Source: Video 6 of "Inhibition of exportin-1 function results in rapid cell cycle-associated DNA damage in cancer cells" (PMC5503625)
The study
The authors treat human cancer-derived and non-transformed cell lines with selective inhibitors of nuclear export, which block exportin-1 (XPO1), and examine DNA integrity, cell cycle and cell fate.

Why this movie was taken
It is one example from live tracking of single HT-1080 fibrosarcoma cells treated with 1 µM selinexor. The cells stably express two reporters. Green is mAG-hGem(1/110), which accumulates in S/G2-phase; absence of green is scored as G1-phase. Red is mCherry-BP1-2, a 53BP1 fragment that can gather in bright spots at double-stranded DNA breaks. Single panel, 150 by 150 pixels, widefield fluorescence, 20X objective. Images were taken every 10 min for up to 72 h; the printed clock, apparently hours:minutes, runs from 08:10 to 64:10. Whether it counts exactly from drug addition is not stated. No scale is given.

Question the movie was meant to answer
Does the tracked cell show DNA damage spots, in which cell-cycle phase, and what happens to the spots and the cell over time?

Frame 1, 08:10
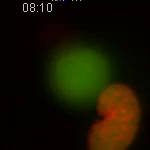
Exportin-1 carries proteins with a nuclear export signal out of the nucleus, and selinexor blocks that traffic, trapping cargoes that include p53 and other growth regulators. These HT-1080 cells report two consequences. Geminin(1-110) builds up from S phase and is normally destroyed by APC/C from late mitosis through G1, so its level tracks the cycle. The 53BP1 fragment is spread through the nucleus until chromatin marks around a double-strand break recruit it into foci. The experiment asks whether a cell under drug acquires breaks, in which phase, and whether it recovers, divides, arrests or dies.

The central cell, presumably the tracked one, is geminin-positive, so it has passed G1. Its geminin fills a smooth, round, defocused body with no nuclear border and almost no 53BP1 signal. It has probably rounded up for mitosis, lifting above the focal plane and releasing geminin into the whole cell as the nuclear envelope breaks down; a loosely attached or dying cell could look similar. Its damage state cannot be read while it is out of focus.

The neighbour is flat and in interphase, with a deeply indented nucleus carrying both reporters, consistent with S/G2. Its 53BP1 is grainy with several small foci, brightest beside the indentation, suggesting some breaks.

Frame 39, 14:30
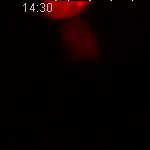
The central cell divides, and one of its daughters is now in G1. The single round geminin-filled body at 08:10 becomes two round bodies by 08:20. By 08:30 each holds a small, compact nucleus bright for 53BP1, and geminin is almost gone by 08:50. That sequence fits cytokinesis, re-formation of two nuclear envelopes with re-import of 53BP1, and APC/C destroying geminin at mitotic exit, so the earlier rounding was mitosis. The sister drifts away and leaves view after 09:30, so its fate is unknown.

The daughter that is followed stays geminin-negative to 14:30, so it has not visibly entered S phase. Six hours of G1 is too short to call arrest, since untreated HT-1080 cells spend about 4 to 6 hours there [PMC4585873]. Its nucleus grows by about 40% in area and elongates. Its 53BP1 dims while the nuclear total stays nearly constant, so this is dilution rather than loss. No distinct foci form, although 53BP1 bodies marking inherited replication damage would be expected from the start of G1 [PMC5751214]; blur could hide small ones.

A different, brighter geminin-negative nucleus has come alongside, with at least one strong 53BP1 focus, suggesting a break in G1. The indented S/G2 neighbour is no longer in view, so its fate is unknown.

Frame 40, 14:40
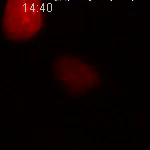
Both cells remain in G1, with no visible geminin, so APC/C probably still keeps the reporter degraded and neither has visibly entered S phase. What changes in these ten minutes is position and nuclear shape. The two nuclei, nearly touching before, are now well apart, and the dim daughter nucleus has gone from elongated to broader and angular. Migrating HT-1080 cells can pull and reshape their nuclei through the cytoskeleton, so this probably reflects motility and continued spreading after mitosis. The separation is large for one interval, however, and any recentring of the view would hide each cell's own path, so I assign identities by brightness and proximity.

The daughter's 53BP1 stays weak and diffuse, giving no evidence of breaks. The brighter neighbour keeps a focus and a fainter spot, consistent with breaks not yet repaired. Its main focus stands out less than before, but focal drift could cause that, so this is not evidence of repair.

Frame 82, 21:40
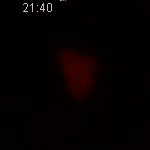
The daughter is still held in G1, now about thirteen hours after the division at 08:20, because geminin has not reappeared by 21:40. Its parent fluoresced brightly for geminin, so a missing reporter is unlikely; APC/C probably still degrades it. Untreated HT-1080 cells spend about 4 to 6 hours in G1 [PMC4585873], so this is already a clear delay. HT-1080 cells have wild-type p53, and trapping it in the nucleus can raise p21 and block CDK2, a plausible brake that this movie does not measure.

The nucleus repeatedly changes between elongated, rounded and wedge-like without fragmenting or condensing, so the cell appears alive and motile. Its 53BP1 remains weak and diffuse, so visible breaks do not explain the delay, though faint foci could be missed.

Around 15:50, two geminin-positive cells pass nearby, showing that others are in S/G2 under the drug. One has 53BP1 foci; the other's deep indentation suggests the earlier neighbour, so that cell had probably not yet divided.

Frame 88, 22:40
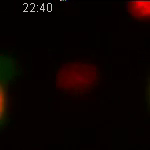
The daughter cell is still in G1, now about fourteen hours after the division that produced it: geminin stays invisible, so another hour of apparent APC/C activity strengthens the case for delay without proving permanent arrest. Its nucleus contracts from a wedge to a compact oval, and its 53BP1 looks slightly brighter by 22:40. A smaller projected area would concentrate the same protein, so this need not mean damage. The faint central streak is too weak and brief to call a focus.

Neighbours sweep past from 22:10, probably because the daughter is migrating and the view follows it, though they may move too. One has a large geminin-positive nucleus with many 53BP1 foci at 22:30, suggesting multiple breaks in S/G2, possibly from replication stress. Dim geminin beyond its border may be cytoplasmic. Another is bright for 53BP1 but geminin-negative. So cells sharing the drug differ in phase and damage, and the daughter's delay still lacks visible breaks.

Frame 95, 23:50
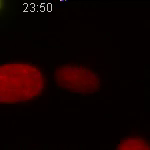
The daughter cell stays in G1, now about fifteen and a half hours after the division that produced it: geminin is still invisible, so APC/C probably remains active and S phase has not visibly begun. The cell is clearly alive and probably crawling. Its nucleus rounds at 22:50, stretches into a long, slightly bent rod by 23:40, then shortens to a tilted oval by 23:50. Such quick, reversible changes suggest cytoskeletal forces on a deformable nucleus rather than apoptotic condensation.

Its 53BP1 stays mostly diffuse. The streak at 22:40 does not persist, and the soft brighter patch at 23:50 is not a discrete focus, so the delay still lacks visible breaks.

Geminin-negative neighbours differ. One shows a strong focus at 23:10, suggesting a break in G1. Another, with a much larger, brighter nucleus, draws alongside by 23:50; its small focus is clearest at 23:40. Its size could reflect prolonged growth or extra DNA, but neither is measured. G1 cells under the same drug thus carry unequal visible damage.

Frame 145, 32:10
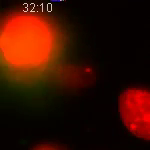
The daughter acquires its first distinct 53BP1 focus in G1, about 22 hours after its birth, which most likely marks a double-strand break. An edge spot at 28:00 and a soft patch at one tip at 29:20 and 29:30 are too weak to score. At the narrow end of the nucleus a spot is then faint at 30:20, compact by 30:30 and strongest around 30:50. It holds that place to 32:10, apart from weaker or blurred views between 31:30 and 32:00 as other nuclei crowd in, so it is a lasting focus rather than a flicker. Geminin is absent to 31:50, so the break arose without S-phase entry, and the arrest-like delay came before it. 53BP1 bodies inherited from replication damage form as cells leave mitosis [PMC5751214], which fits this late onset poorly. At 32:10 glare from a neighbour could hide a weak geminin signal.

That neighbour, edging into view from about 31:10, is rounded and intensely positive for 53BP1, with a geminin haze. It could be mitotic, but its concentrated 53BP1 differs from the rounded mother cell and also fits a dying one; a similar body crossed the daughter at 27:00. Another geminin-negative neighbour carries several 53BP1 foci. Two small 53BP1-positive bodies near the daughter at 25:10 could be nuclear fragments, of uncertain origin.

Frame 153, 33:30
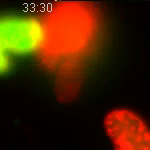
The daughter is still in apparent G1, about 25 hours after its birth. At 32:50, with the rounded neighbour's glare farther away, its nucleus shows no geminin, which resolves the doubt at 32:10. Its damage signal changes from one focus to several before weakening. Two spots are present at 32:20 and one at the edge at 32:40. Only specks show at 32:50 and 33:00, but two bright spots return at 33:10, are weaker at 33:20, and leave little more than an edge speck at 33:30. Visible damage has therefore lasted about three hours since 30:30, with gaps. The nucleus turns between views, so individual spots cannot be followed; rotation or focal drift may cause the gaps, and repair or new breaks may change the number. The fading fits repair getting under way but does not prove it.

The rounded neighbour stays intensely 53BP1-positive for 80 minutes without visibly dividing or fragmenting, so prolonged mitosis and a rounded, stressed cell both remain possible. A strongly geminin-positive cell, thus in S/G2 or early mitosis, lies against it from 32:30. A geminin-negative neighbour with uneven 53BP1 slides past the daughter, and another has many 53BP1 patches over apparent weak geminin, suggesting widespread damage around S-phase entry.

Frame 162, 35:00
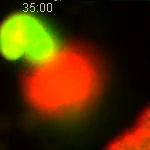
The daughter's cycle state cannot be read for most of this interval, because the rounded, intensely 53BP1-positive neighbour repeatedly comes to lie over it. It is not lost throughout, however. At 33:40 its nucleus lies clear as a smooth oval with an edge spot of 53BP1, and the geminin signal over it is only the neighbour's broad halo, with no nuclear outline. At 34:20 part of the nucleus protrudes from beside the neighbour, so the cell is still there and has not broken up. Otherwise it is probably underneath, and its disappearance is not evidence of death or S-phase entry. The edge spot suggests that some damage remains more than three hours after the focus formed.

The rounded neighbour's lobed outline probably comes partly from this overlap, and it does not visibly divide or fragment. Nearly three hours since 32:10 exceeds the mean of about 2 hours in mitosis reported under selinexor [PMC4585873], so mitotic delay or a stressed, loosely attached cell is more likely; its saturated signal hides any foci.

The geminin-positive cell now shows a smooth, sharply bounded, deeply notched nucleus, which favours interphase S/G2 over the early mitosis I left open at 33:30. Its internal 53BP1-rich patch, away from the overlap, may mark damage. The heavily patched neighbour retains its 53BP1 pattern through 34:30, suggesting persistent damage.

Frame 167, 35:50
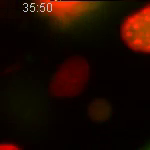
The daughter has survived the overlap and is still in apparent G1, about 27 and a half hours after its birth. A nucleus matching its dim 53BP1 emerges beside the rounded neighbour at 35:10, confirming that it had only been hidden. The faint geminin-like haze over it at 35:20 is probably the neighbour's glare, because by 35:50, well clear of that cell, its nucleus shows none. APC/C therefore probably still degrades geminin. Its smooth oval nucleus shows no condensation, and 53BP1 stays diffuse; faint specks at 35:10 and 35:30 do not last. The spots seen up to 33:40 have thus left no visible successor, which fits repair followed by a continuing arrest-like state, perhaps maintained by p53–p21.

The rounded neighbour remains undivided more than four hours after it edged into view, making ordinary mitosis still less likely. The patched neighbour keeps many distinct 53BP1 foci over weak geminin, consistent with persistent damage near S-phase entry.

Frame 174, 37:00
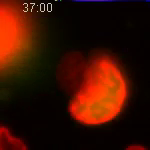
The daughter is still in apparent G1, nearly 29 hours after its birth. Its nucleus shows no geminin at 36:50, so the slight tint near the rounded neighbour at 36:30 was probably glare. Its 53BP1 stays dim and diffuse with no persistent focus, consistent with an arrest-like state outlasting visible damage. The nucleus goes from a slender oval to a rounder shape without condensing, so the cell looks alive.

The patched neighbour shows a large, kidney-shaped nucleus that partly overlaps the daughter by 37:00. It still carries weak geminin, and discrete 53BP1 foci at 36:40 give way to broad bands at 37:00. Focus and overlap could merge them, so this is not evidence of repair. Geminin shows best in 53BP1-poor patches, possibly nucleoli. The sustained low geminin suggests slow S-phase entry or progression with persistent damage.

The rounded neighbour remains undivided after at least five hours, further disfavouring ordinary mitosis. Another, geminin-negative cell has a ragged, 53BP1-rimmed nucleus by 36:50, perhaps folded or deteriorating.

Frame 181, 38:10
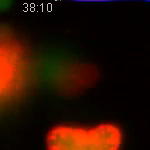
The daughter stays in apparent G1, nearly 30 hours after its birth. Its nucleus, clear of the rounded neighbour's glare from 37:30 to 38:00, shows no geminin, so APC/C probably still degrades it. 53BP1 remains dim and diffuse without a distinct focus, and the nucleus lengthens, tilts and shortens without condensing, consistent with a living, motile cell in an arrest-like state.

The geminin haze touching the daughter at 38:10 most likely belongs to a separate, defocused round body, already distinct from its nucleus at 37:50, so it does not indicate S-phase entry. That body and a smaller, sharper one lack visible 53BP1; they may be rounded cells or detached cell remnants. Some haze I earlier attributed to the rounded neighbour may have come from such bodies.

The rounded neighbour is still undivided after more than six hours. The patched neighbour retains weak geminin and patchy 53BP1 in a notched nucleus, consistent with persistent damage. A geminin-negative cell passing at 37:50 is so bright for 53BP1 that foci cannot be judged.

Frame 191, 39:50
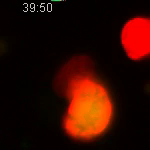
The daughter remains in apparent G1, about 31 and a half hours after its birth. At 38:30 the round geminin-positive body stands clear of its nucleus, which supports the earlier reading that the haze at 38:10 belonged to something else. The exposed nucleus shows no geminin through 39:50, so APC/C probably still degrades it. Its 53BP1 stays dim without a distinct focus, and the nucleus remains a smooth, changeable oval, so the arrest-like state continues without visible breaks or signs of death. A neighbour repeatedly overlaps it from 38:40 and hides part of it at 39:50.

That neighbour, probably the patched cell judging by its notched nucleus, keeps weak geminin and uneven 53BP1. More than six hours without a clear geminin rise suggests stalled or very slow S-phase progression, probably under persistent damage.

Geminin-negative cells also differ: one has a creased nucleus at 38:40 and 39:00, and another a small, ragged, 53BP1-rimmed nucleus at 39:00, perhaps deteriorating. The rounded neighbour leaves view with its fate unresolved.

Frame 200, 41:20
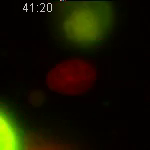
The daughter remains in apparent G1, about 33 hours after its birth. The patched neighbour moves off by 40:10 and exposes its nucleus, which shows no geminin, so APC/C probably still degrades the reporter. Its 53BP1 is diffuse; the slightly brighter central patch at 40:50 and 41:20 is too soft to score as a focus. The smooth oval turns without condensing or fragmenting, so the cell looks alive and the arrest-like state persists without visible breaks.

In sharper focus at 40:10 to 40:30, the patched neighbour carries clumped 53BP1 around its nuclear rim and weak geminin inside. The broad pattern at 39:50 was therefore partly blur, and its damage probably persists during stalled S-phase progression.

At 41:10 a large, defocused 53BP1-rich cell covers the daughter, yet ten minutes later the daughter is unchanged, so this was overlap rather than a burst of damage. A strongly geminin-positive cell lies beside it, the same pairing as at 33:30 to 37:20, so this is probably the rounded neighbour returning, still undivided about ten hours after it first edged into view. That makes ordinary mitosis very unlikely. Another, blurred geminin-positive body with some 53BP1 could be mitotic, dying or merely out of focus.

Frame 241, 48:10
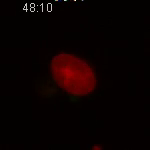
The daughter remains in apparent G1, nearly 40 hours after its birth, so this now looks like sustained arrest, though permanence is unproven. A defocused geminin-positive body crosses its nucleus between 42:30 and 43:20, lending it a false geminin tint, and the nucleus is geminin-negative again at 43:30 once the body has moved clear. The fainter tint that comes and goes between 44:40 and 45:20 is probably the same stray haze. Geminin is absent at 47:00 and 48:10, so APC/C probably still degrades it.

A brighter 53BP1 patch, which I treated as minor at 41:20, recurs near the nuclear centre in most sharp views through 48:10. It may be a lasting feature, either a diffuse damage domain or a nuclear fold, but it is not a compact focus that clearly indicates a break. Overall 53BP1 is also brighter: by 48:10 the nuclear total is about three times that of the first thirteen hours after division, while nuclear area is only about 30% larger. Reshaping alone would not raise the total, so continued synthesis without dilution by division is the likelier cause, although a change in exposure cannot be excluded.

The blur at 45:50 is focal drift, since a smooth, intact oval returns; the cell shows no sign of dying. Its neighbours have mostly left view, with unknown fates.

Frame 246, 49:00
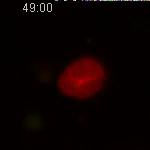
The daughter remains in apparent G1, nearly 41 hours after its birth. Its nucleus is clear of other cells and shows no geminin, so APC/C probably still degrades the reporter and the sustained arrest continues.

The central 53BP1 feature now looks more like a nuclear fold than the diffuse damage domain I left open at 48:10. It is a short streak at 48:20, two soft patches at 48:30 and 48:40, a compact spot at 48:50, and a thin line running from a small bright knot toward the nuclear edge at 49:00. A crease in the envelope could concentrate diffuse 53BP1 along such a line, and its form would shift as the nucleus deforms. The knot could still be a small focus at a break, but one compact view at 48:50 is not enough to score it.

The nucleus changes tilt and becomes broader and slightly angular by 49:00, probably under cytoskeletal forces in a living, motile cell. It neither condenses nor fragments.

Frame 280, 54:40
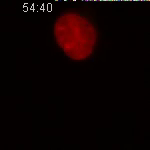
The daughter remains in apparent G1, about 46 hours after its birth. Its nucleus shows no geminin even when well clear of other cells, so APC/C probably still degrades the reporter and the sustained arrest continues without visible S-phase entry.

The central 53BP1 feature proves to be lasting for a time. From 49:10 to about 50:00 it is a compact spot at the same place in every view. At its sharpest it has about as much local excess 53BP1 as the focus around 31:00, though against a nucleus about twice as bright. It softens into a streak or patch from 50:10 and is no longer distinct by 51:20. With the compact view at 48:50, it stays in place for about two hours, which makes a second G1 break a credible reading. The line seen at 49:00 and the streaks after 50:20 keep a fold possible. Later features are weaker: a small spot from 52:10 to 52:50, bright bands at 53:30, and from 54:20 a patch beside a shallow edge indentation, where folding of a deforming nucleus could again contribute.

The smooth oval turns and changes shape without condensing or fragmenting, and its shift by 54:40 suggests the cell is still motile. A geminin-negative neighbour at 51:50 has a 53BP1-rich patch beside a notch, which could be damage or a fold.

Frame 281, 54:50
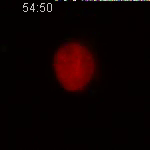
The daughter remains in apparent G1, about 46 and a half hours after its birth. Its isolated nucleus shows no geminin, so APC/C probably continues to degrade the reporter and the sustained arrest is unchanged.

The 53BP1 patch beside the edge indentation fades from view within these ten minutes, as the indentation becomes less clear. The nucleus is also softer in focus, which blurs its edge and its internal detail together, so the loss shows neither repair of a break nor smoothing of a fold. A feature present since 54:20 could simply lie outside the focal plane. Only a faint central streak and slight graininess remain, too weak to score as damage. The nucleus keeps nearly the same size and turns slightly into a smooth egg shape, with no condensation or fragmentation, so the cell shows no sign of dying.

The nucleus returns to the middle of an otherwise empty view, so the shift I took as motility at 54:40 may partly reflect recentring or stage movement, and it is weak evidence for crawling.

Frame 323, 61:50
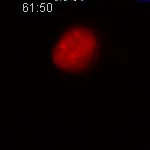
The daughter remains in apparent G1, about 53 and a half hours after its birth. Its nucleus shows no geminin at any point, so APC/C probably still degrades the reporter and the sustained arrest continues.

Its 53BP1 is uneven through most of this interval. The edge patch lost at 54:50 is back at 55:00 when focus sharpens, so it had not been repaired or smoothed away. Low-contrast spots and patches then recur: one near the edge is seen on and off from 55:40 to 56:40, and another from 57:50 to about 59:00. Branching ridges run through the nucleus from 58:20, with a bright curved band at 59:30 and several small spots from 60:10 to 60:30. By 61:50 a compact spot lies near the nuclear edge beside softer patches. The ridges fit creases in the nuclear envelope, or 53BP1 crowded between nucleoli that exclude it. The small spots stand out much less than the focus around 31:00, but some keep roughly the same place for up to an hour, so late, low-level damage is possible rather than shown.

The nucleus turns and alternates between oval and rounder shapes without condensing or fragmenting, so the cell shows no sign of dying.

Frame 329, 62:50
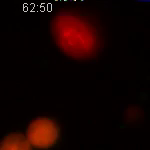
The daughter remains in apparent G1, about 54 and a half hours after its birth. Its nucleus shows no geminin throughout, so APC/C probably still degrades the reporter and the sustained arrest continues.

The edge spot at 61:50 is lost to blur at 62:00 and cannot be identified afterward, so its persistence as a break is unsupported. Streaks of 53BP1 appear by 62:10, and a brighter patch then persists from 62:20 to 62:50, with a second near the opposite edge until 62:30. Thin, branching lines at 62:50 favour creases or chromatin crowded between nucleoli, but a persistent damage domain remains possible. The nucleus rounds, then elongates without fragmenting.

At 62:50 it abruptly shifts and tilts as two touching, rounded neighbours appear, probably partly through a view shift; its similar 53BP1 pattern supports the same identity. Those neighbours carry both reporters in smooth, featureless bodies: they may be mitotic, dying or detached, and autofluorescence of dead cells could mimic the double signal.

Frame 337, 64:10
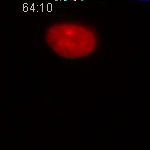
The daughter ends the movie alive and in apparent G1, nearly 56 hours after its birth by division at 08:20. Its nucleus still shows no geminin, so APC/C probably kept degrading the reporter throughout a sustained arrest, with no visible S-phase entry, further division or death. Whether the arrest is permanent, as in senescence, cannot be told.

A central 53BP1 patch sharpens at 63:00, but the nucleus then lies partly outside the view, so its fate is unclear. A patch near the nuclear edge at 64:00 becomes a compact spot at 64:10. That is only a candidate break, of lower contrast than the focus around 31:00, and recording ends before its persistence can be tested. The cell thus shows one clear episode of damage in G1, from about 30:30 to 33:40, that leaves no visible focus by 35:50, then a credible second focus around 49:20 and uncertain spots later. No visible break preceded the delay.

A rounded double-positive body reappears at 63:30 and vanishes by 63:40 although the daughter barely shifts. This mobility favours a loosely attached or floating, probably dying cell over one anchored in mitosis.

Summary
Selinexor blocks exportin-1, trapping cargoes such as p53 in the nucleus; in other work this can raise p21 and restrain CDK2, halting cells before S phase. Here, the tracked HT-1080 cell begins rounded and geminin-positive at 08:10 and divides: two round bodies are present at 08:20, each holds a small 53BP1-positive nucleus by 08:30, and geminin is almost gone by 08:50, as expected when APC/C destroys it at mitotic exit. The followed daughter remains geminin-negative whenever readable until 64:10, nearly 56 hours, indicating sustained G1 arrest; untreated HT-1080 cells spend about 4 to 6 hours in G1 [PMC4585873]. Its nucleus stretches, rounds and turns without fragmenting, so the cell appears alive. 53BP1 is weak and diffuse until a compact focus appears at 30:30. Damage spots, with gaps, are seen until 33:40 and are gone by 35:50. Total nuclear 53BP1 climbs from about 22:00, and from about 42:00 the nucleus becomes less even, with patches, lines and a compact central spot around 48:50 to 50:00. Neighbours under the same drug differ: some are in S/G2, some carry many 53BP1 foci, and some are rounded, with unresolved fates.

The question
The movie answers most of this. The daughter acquires a clear 53BP1 focus in G1. It holds its place from 30:30 to 32:10, two spots are seen at 32:20 and again at 33:10, and an edge spot remains at 33:40. No focus is seen in the clear views from 35:50 to 41:00, although the nucleus turns repeatedly, which favours repair over rotation or focal drift without proving it. Later candidates include a compact spot around 49:20, which lasts over an hour but may lie on a fold, low-contrast spots after 55:00, and a spot at 64:10 whose persistence could not be tested. The cell's fate is clear only to the end of recording: alive, geminin-negative and not divided again. Damage in the mother could not be read at 08:10, and identity through crowding at 33:50 to 35:00 rests on continuity.

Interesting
First, the daughter had been in G1 for about 22 hours, several times the untreated length, before its first distinct focus. Trapped p53 or unseen damage inherited from the mother could cause the delay, though no 53BP1 bodies were seen early in G1, when inherited replication damage usually shows them [PMC5751214]. I am confident of the order, not the cause. Live p21 and CDK2 reporters in p53-knockout and drug-resistant XPO1 C528S cells would test this.

Second, total nuclear 53BP1 is nearly constant for the first thirteen hours after division, then rises about fourfold by the end, while nuclear area grows only by about a third to two-fifths. The reporter probably accumulates without dilution by division; exposure or display changes could contribute. Confidence is moderate to good. Raw confocal stacks with an inert nuclear control would test it.

Third, a neighbour, probably the same cell throughout, combines weak geminin with extensive, patchy 53BP1 for about seven hours (37:00 shows it). It may be stalled near S-phase entry with persistent damage. Confidence is low to moderate. EdU, PCNA and γH2AX would separate replication stalling from reporter patterning around nucleoli.

